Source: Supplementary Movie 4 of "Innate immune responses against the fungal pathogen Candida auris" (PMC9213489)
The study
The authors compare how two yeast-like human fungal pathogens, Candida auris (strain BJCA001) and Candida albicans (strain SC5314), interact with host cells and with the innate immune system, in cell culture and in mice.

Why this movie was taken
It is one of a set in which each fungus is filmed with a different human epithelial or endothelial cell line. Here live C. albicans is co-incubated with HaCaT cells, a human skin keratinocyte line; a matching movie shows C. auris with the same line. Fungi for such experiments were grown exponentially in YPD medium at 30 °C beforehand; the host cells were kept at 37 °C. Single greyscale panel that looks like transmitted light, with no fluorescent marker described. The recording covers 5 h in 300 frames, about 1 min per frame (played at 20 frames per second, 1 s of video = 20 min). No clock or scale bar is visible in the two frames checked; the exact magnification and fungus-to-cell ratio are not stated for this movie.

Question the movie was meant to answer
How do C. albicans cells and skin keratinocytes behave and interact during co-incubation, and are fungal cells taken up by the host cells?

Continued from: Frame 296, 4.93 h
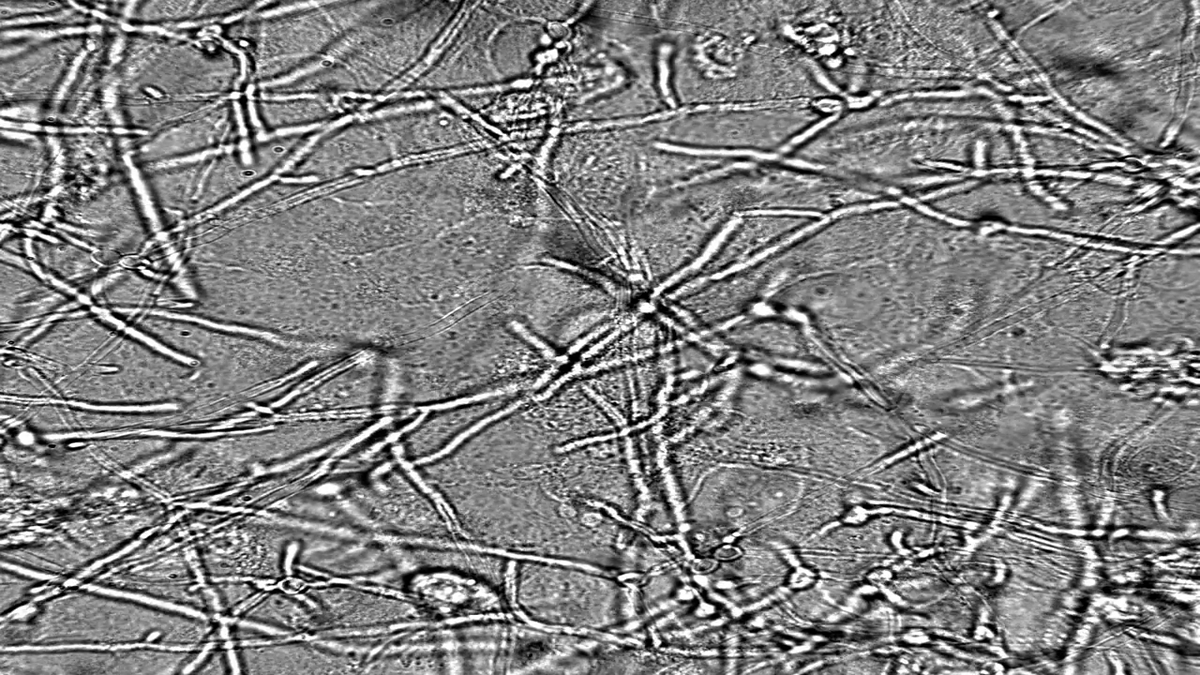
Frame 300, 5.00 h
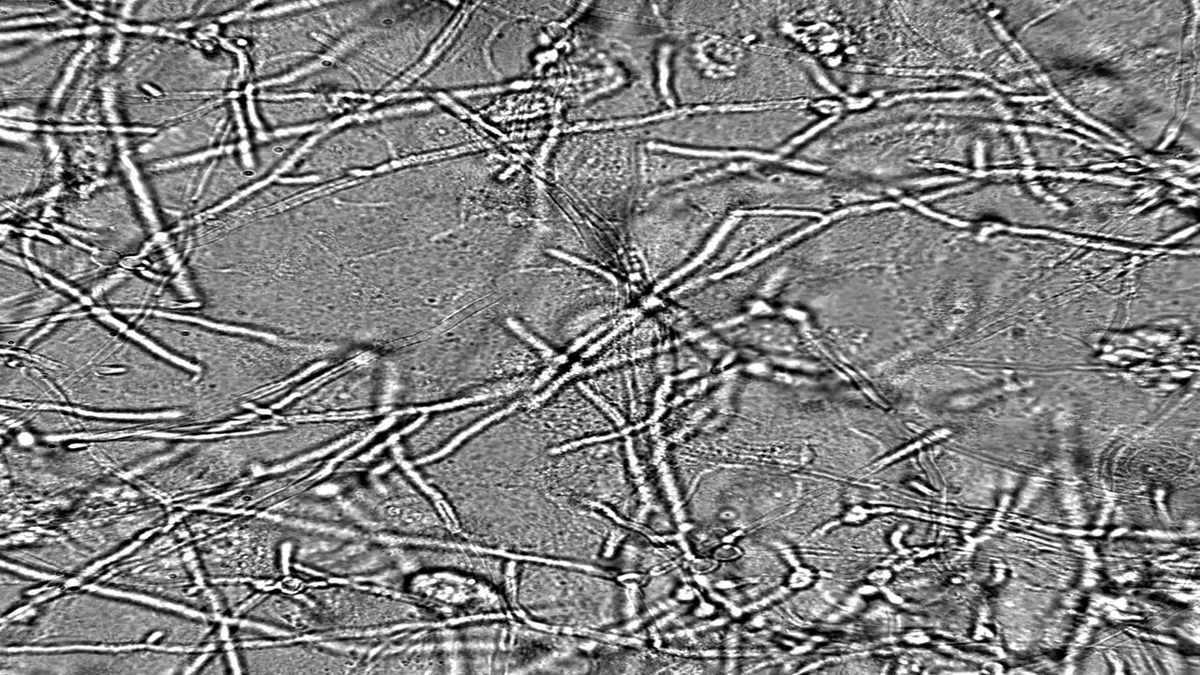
Host-cell changes beside growing hyphae reach their end state for this recording. On the left flank of the central descending hyphae, the last distinct pale round bodies fade by about 4.97 h, leaving a faint granular curve. Clearing need not mean death: in other epithelial cells, toxin-damaged membrane is pinched off as blebs by ESCRT proteins, which repairs the surface [PMC8755444]. Defocus could also contribute.

The elongated keratinocyte at the right margin stays granular and rimless, and shifts until it overlaps the hyphal tip that met it. A mere focal change is now less likely and death more so. The overlap is not proof of entry, since over, under and inside look alike here.

The central hub's arm slides toward the mother cells while the dark fold in the strand fan narrows. Tension between the colony and host membrane is a plausible guess. Candida albicans still extends, including slightly at the left-pointing tip of the upper right network.

Over 5 h, yeasts became a branching hyphal mesh over keratinocytes that show only local damage. No uptake is demonstrable, though shallow invasion cannot be excluded. Fungal causation is likewise unproven, because some cells were compromised at the start and these frames include no fungus-free control.

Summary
Candida albicans turned from budding yeast into a branching hyphal mesh over a keratinocyte sheet that suffered visible damage only locally. At 0 h, smooth mother-bud pairs lay among flat HaCaT cells, some already rounded. Germ tubes appeared by about 0.2 h and were widespread by 0.64 h. Tips then extended at a broadly steady pace without obvious widening, as expected if secretion is focused at the apex (known from other work). The picture is stretched sideways by about 1.8, so yeast shapes and lengths in different directions are not directly comparable. Mother cells started second tubes by about 2.3 to 2.5 h, and side branches were clear by 3.7 to 3.9 h, multiplying the growing tips. Colonies kept pivoting and slipping, so anchorage stayed incomplete.

Host cells responded locally. A granular keratinocyte pushed out a smooth bleb from about 1.9 h and drew it back by about 3 h. A rounded cell lost its rim from about 3.76 h as a new short tube reached it. Beside the central hyphae, a flat cell's margin blebbed from about 4.57 h and largely cleared by 5 h. Another compromised cell became granular near 4.9 h as a hyphal tip met it. Flat host cells showed no general lysis, although the mesh and focus increasingly hid their borders.

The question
The movie answers partly. It clearly shows how the fungus behaves: yeasts at 0 h, long hyphae crossing keratinocytes at 2.26 h, branching at 3.68 h and a dense mesh by 4.38 to 5.00 h. Most hyphae crossed host cells and other filaments without lasting arrest; a few bent at a cell border, and I saw no consistent homing.

Uptake is not demonstrated. No engulfing cup or enclosed fungus appeared, and faint segments that later sharpened fit tilting better than internalisation. Partial or shallow entry remains possible because transmitted light cannot separate over, under and through. Host damage from about 3.8 h is compatible with fungal injury, but cause is unproven without a fungus-free control. The matching C. auris movie also shows rounded keratinocytes from the start and smooth blebs by its last hour, so neither sign is specific to hyphae.

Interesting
First, hyphal colonies kept pivoting to the end, sometimes shifting within minutes. At about 3.05 h the lower central colony jumped while the outer sheet changed much less, which argues against a simple stage shift. Adhesion may lag behind growth, letting tips lever colonies loose. I am confident of the movement, less of its cause, since medium flow could contribute. Compare wild type with *als3* mutants under gentle flow, tracking fixed debris.

Second, two already compromised keratinocytes lost their smooth rims within minutes of a hyphal tip reaching them, at about 3.8 and 4.9 h. I am confident of the timing, not of cause: two cases could be chance, and dying cells may simply swell or shift into tips. Membrane dye, propidium iodide and counts of untouched rounded cells would test it.

Third, one flat keratinocyte's margin blebbed beside hyphae, then largely cleared within about 25 min. This could be injury followed by shedding of damaged membrane, which oral epithelial cells use to survive candidalysin [PMC8755444]. I am moderately confident of the blebbing, but not of its cause or of recovery. Candidalysin-deficient *ece1* mutants, calcium and ESCRT imaging, and fungus-free controls would help separate these.

